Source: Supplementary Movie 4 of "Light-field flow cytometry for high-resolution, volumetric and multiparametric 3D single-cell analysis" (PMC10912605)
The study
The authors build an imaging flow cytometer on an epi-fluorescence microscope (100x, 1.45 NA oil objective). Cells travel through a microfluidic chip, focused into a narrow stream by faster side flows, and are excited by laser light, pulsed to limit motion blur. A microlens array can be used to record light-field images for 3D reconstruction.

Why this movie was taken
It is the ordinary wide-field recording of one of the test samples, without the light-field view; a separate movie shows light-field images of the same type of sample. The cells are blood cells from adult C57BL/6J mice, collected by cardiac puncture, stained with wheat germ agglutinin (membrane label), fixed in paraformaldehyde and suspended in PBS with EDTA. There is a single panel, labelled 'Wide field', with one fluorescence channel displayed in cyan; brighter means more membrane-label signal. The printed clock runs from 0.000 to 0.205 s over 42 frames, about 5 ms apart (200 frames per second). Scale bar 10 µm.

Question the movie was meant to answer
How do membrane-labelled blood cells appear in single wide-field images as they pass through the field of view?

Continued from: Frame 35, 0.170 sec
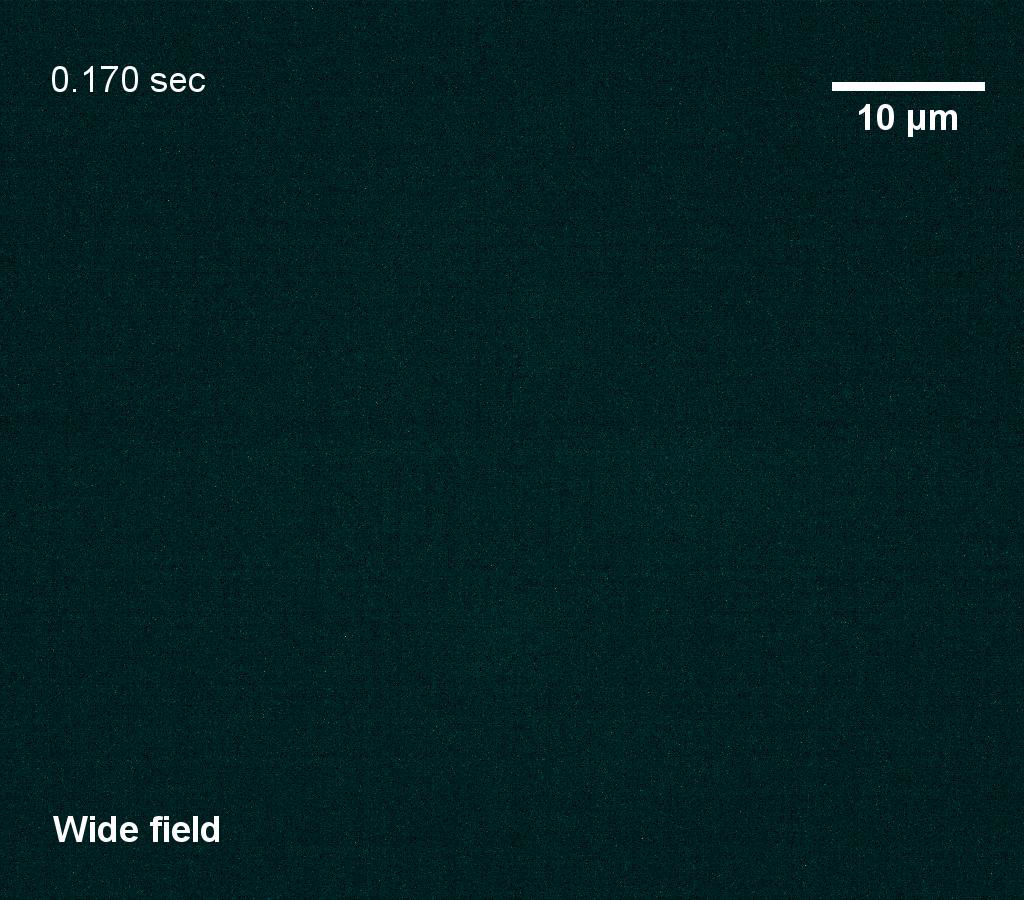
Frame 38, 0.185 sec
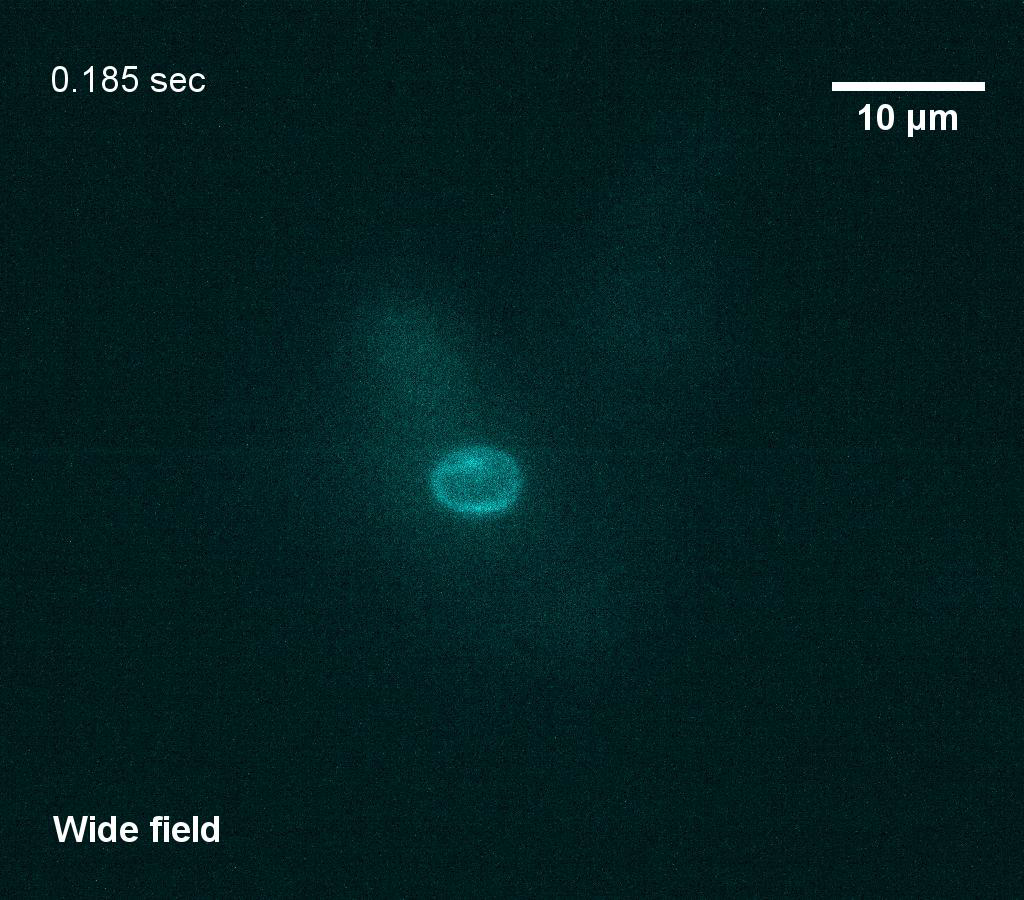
Labelled cells are visible again after three successive exposures with none recognisable. All four gaps have now lasted three exposures, a regularity that suits a beat between laser and camera better than an uneven blood supply, although neither was recorded.

One arriving cell lies near focus, its wheat germ agglutinin marking an oval rim about 6 by 4.5 µm. A second bright arc runs just inside one long side. A closed convex shell would give only the outer rim, so the arc probably marks the shoulder of a dimple or a fold in a tilted red cell held in shape by fixation. This is among the movie's better evidence for a biconcave cell, although internal label in a small lymphocyte or an attached platelet could mimic it. The rim is weaker at both ends, perhaps from tilt or slight motion blur.

The elongated haze beside it is probably one or more cells at other depths, overlapping in projection, and weaker hazes suggest further cells.

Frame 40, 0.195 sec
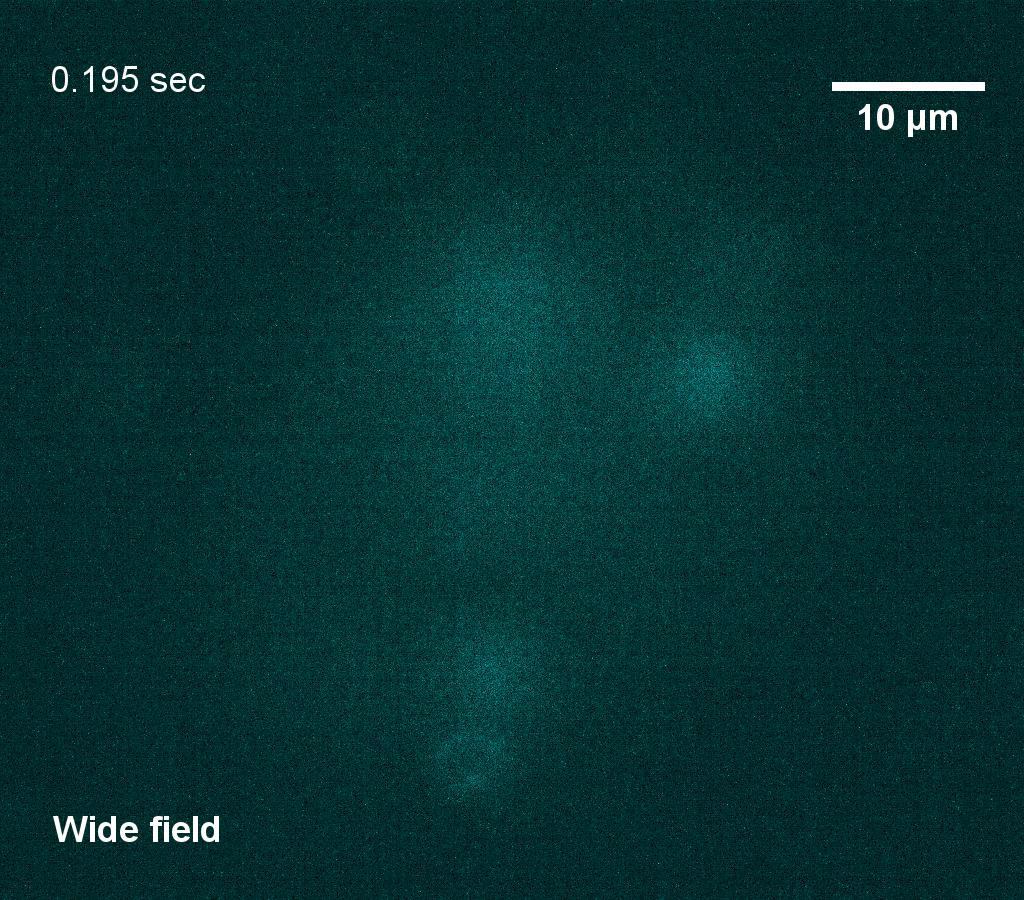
The stream keeps delivering cells, but they now pass mostly outside the focal plane. At 0.190 s the flow had carried the oval cell with the inner arc about 35 µm downstream (7 mm/s), where a faint ringed edge shows at the field margin, cut off and dimly lit. The place it left holds haze, partly residue. This second view is too dim and incomplete to test whether the doubled contour was a dimple.

At 0.195 s at least four sources are present. One bright, blurred cell may be a very faint disc that lay upstream at 0.190 s, about 41 µm away. The only cell now showing an outline is a faint ring about 5 by 4 µm, with more wheat germ agglutinin signal along one side. A tilted or partly rounded red cell fits, as does a small lymphocyte. A blurred cell lies about 6–7 µm away, centre to centre, so lectin bridging is possible, but their different sharpness suggests different depths. The broad haze is probably several overlapping or deeper cells.

Visible cells here fit the 45–50 ms rhythm, which these exposures alone cannot test further.

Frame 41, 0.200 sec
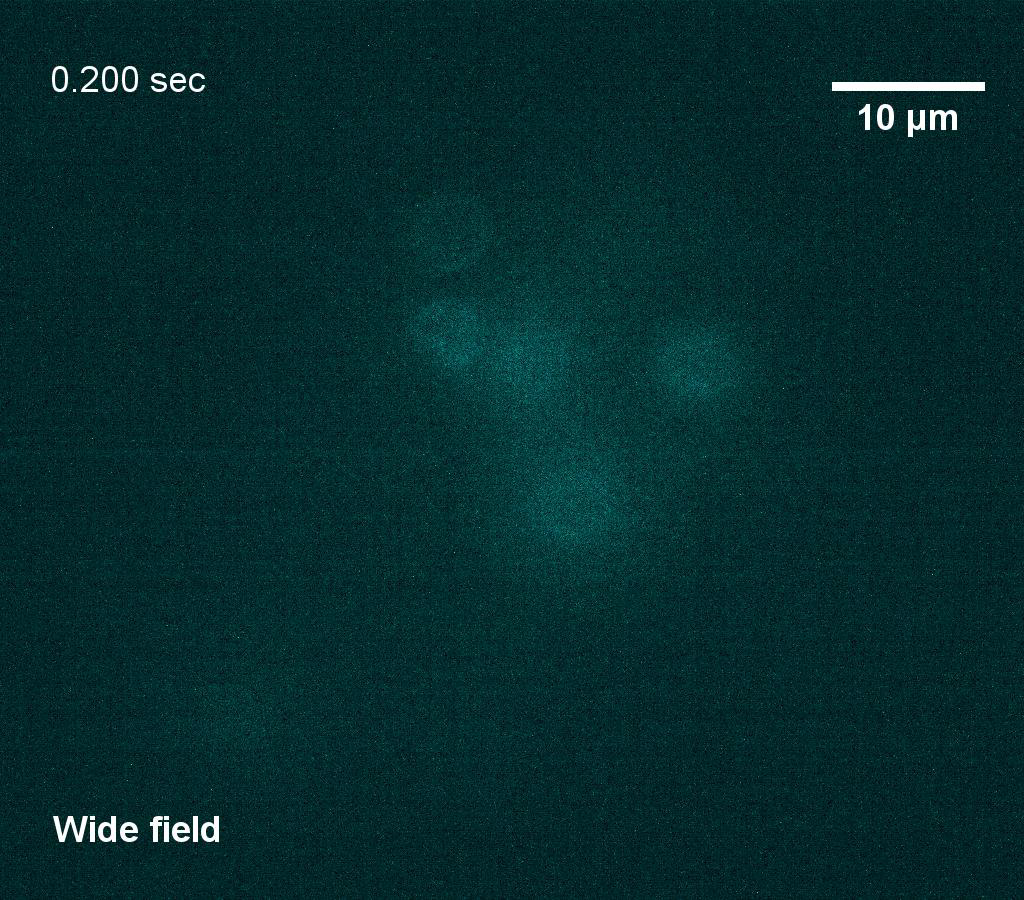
The stream is still supplying cells, with at least five now spread over several depths. Two lie near enough to focus for wheat germ agglutinin to outline them: a faint, nearly round cell about 5 µm across, and below it a brighter, slightly oval one of about 5 by 4.5 µm. Either could be a tilted or partly rounded red cell, or a small lymphocyte. Their centres are 6–7 µm apart, leaving a gap between the outlines, so lectin is probably not joining them. The oval cell does meet a blurred neighbour, but their unequal sharpness favours overlap in projection.

These two cells have roughly the spacing of the ring and blurred cell at 0.195 s, but a match would need about 28 µm of travel across the stream, at right angles to the flow seen in every earlier pair, so they are new cells.

A separate soft disc lies within about 1 µm of an earlier blur. Its strength is too high for residue. A stuck cell is possible, but its label is now flatter rather than centrally peaked, so chance arrival is likelier; the next exposure can test this.

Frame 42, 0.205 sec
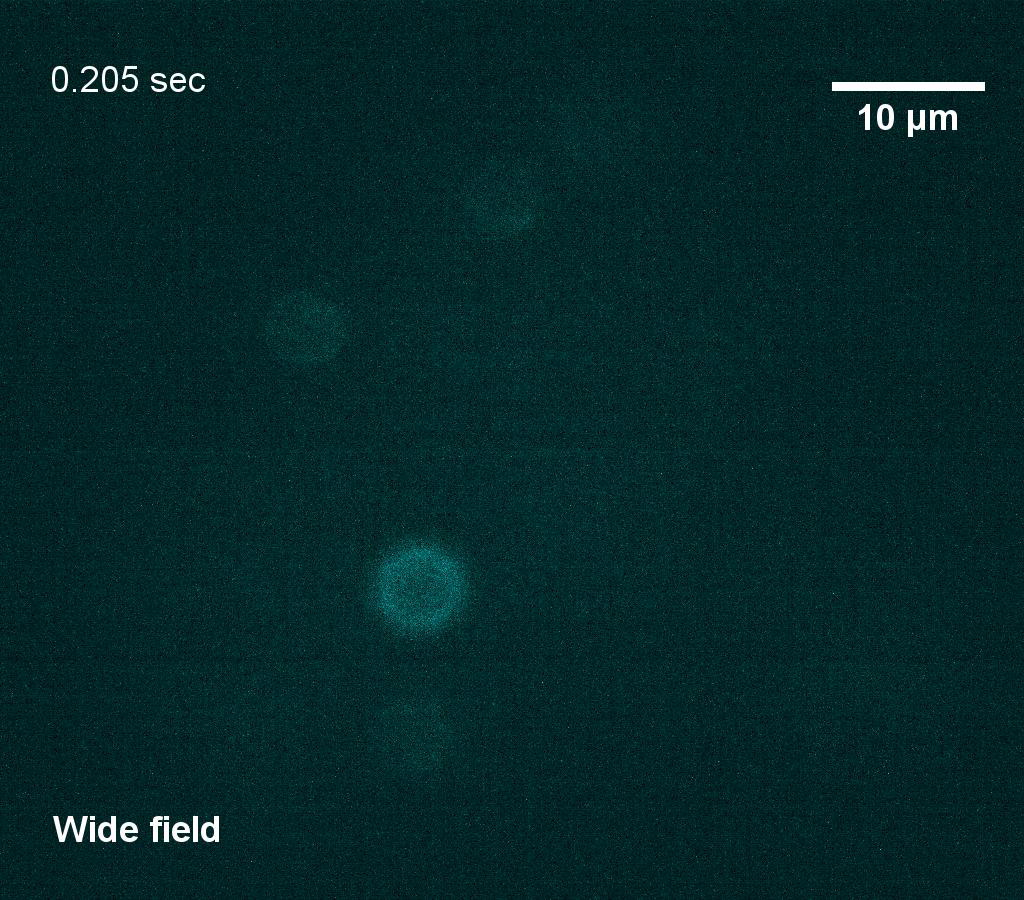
The stream swaps its group once more, and the possible stuck cell's place is now empty, so flow removed it too. At least four cells pass. None is securely paired with the last exposure, which is expected, because most of those cells lay near mid-field and a 35–42 µm step takes them out of view.

The brightest is nearly circular, about 6 µm across. Wheat germ agglutinin forms a broad band inside its edge, with weaker label across the centre. A face-on red cell fits well, since the thick shoulder around its dimple could widen the band, but slight defocus of a small lymphocyte could too. Another cell has a fairly clear outline yet glows weakly, so defocus alone does not explain its dimness; it may carry less lectin, or receive less light farther from the field centre.

Fixation preserved varied outlines, but across the movie one wide-field view rarely separates shape from tilt and depth. Repeated pairs do settle the transport: cells move one way at about 7–8 mm/s. The cause of the regular gaps was not recorded, though a lapse in excitation fits best.

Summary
Mouse blood cells pass here as fixed shells. Wheat germ agglutinin binds sialic acid and N-acetylglucosamine on their surface glycoproteins, paraformaldehyde holds their shapes, and EDTA limits clotting and platelet adhesion. Flow does the moving, and I saw no cell change itself. Cells shift one way along the channel by about 35–42 µm per 5 ms exposure (7–8 mm/s), so some are seen twice, such as the ringed cells at 0.055–0.060 and 0.115–0.120 s. Near-focus rings moved 35–36 µm and some blurred cells up to 42 µm, perhaps because flow speed varies with depth.

Most cells, 4–6 µm across, fit red cells seen face-on or tilted, though small lymphocytes could look alike. Ringed cells passed near focus at 0.045, 0.115, 0.145, 0.165 and 0.205 s, while others in the same exposures often blurred. A strongly labelled source at 0.060 s may have been a white cell or a cluster.

Three-exposure runs without recognisable cells began near 0.030, 0.075, 0.125 and 0.170 s. Upstream cells that flow should have kept in view were missing at 0.075 and 0.125 s, and a separate light-field recording of the same sample type has gaps of the same length and spacing. A recurring lapse in excitation or its timing is therefore likelier than pulsed supply, though neither was recorded. The faint haze at the start of each gap is residue of the previous exposure.

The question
The movie answers this partly. It shows well that the cells' appearance depends on focus and orientation. Near focus, the lectin outlines a thin rim with weaker signal from the upper and lower membrane (0.045, 0.115 s), or a broader band (0.205 s). Tilted cells probably give the ovals at 0.100 and 0.185 s. Out of focus, cells become soft discs or glows without a rim (0.000, 0.065, the two bright cells at 0.165 s).

It does not show which cells are red or white, or their true three-dimensional shape. A closed shell of any kind can give a ring, and each cell was seen at most twice, the second time usually dim and near the field margin.

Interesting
1. Cells sharing an exposure differ in brightness (0.165, 0.205 s). Bright ones may be white cells or overlaps. Loss of sialic acid with red-cell age is an old proposal, but a review notes that content does not change significantly (PMC8006275), so age is a weak explanation. Moderately sure that signal differs, unsure why, since excitation weakens toward the margins. Each exposure also has its own display scale. Test: co-stain TER-119, CD45, CD71 and DNA, and integrate lectin signal in depth.

2. Some cells carry a spot, streak or arc on or inside the rim (0.100, 0.105, 0.115, 0.185 s). These could be dimple shoulders, fixed folds, attached platelets or internal label. The cell at 0.115 s kept a bright arc at 0.120 s, perhaps turned by shear. Low to moderate confidence in a dimple. Test: three-dimensional imaging with CD41 and a DNA dye.

3. Round profiles range from about 5 to 6 µm. Narrower ones may be red cells partly rounded by fixation or the lectin, or small lymphocytes. Low confidence, as blur affects width. Test: measure the volume and shape of sorted red cells before and after staining and fixation.

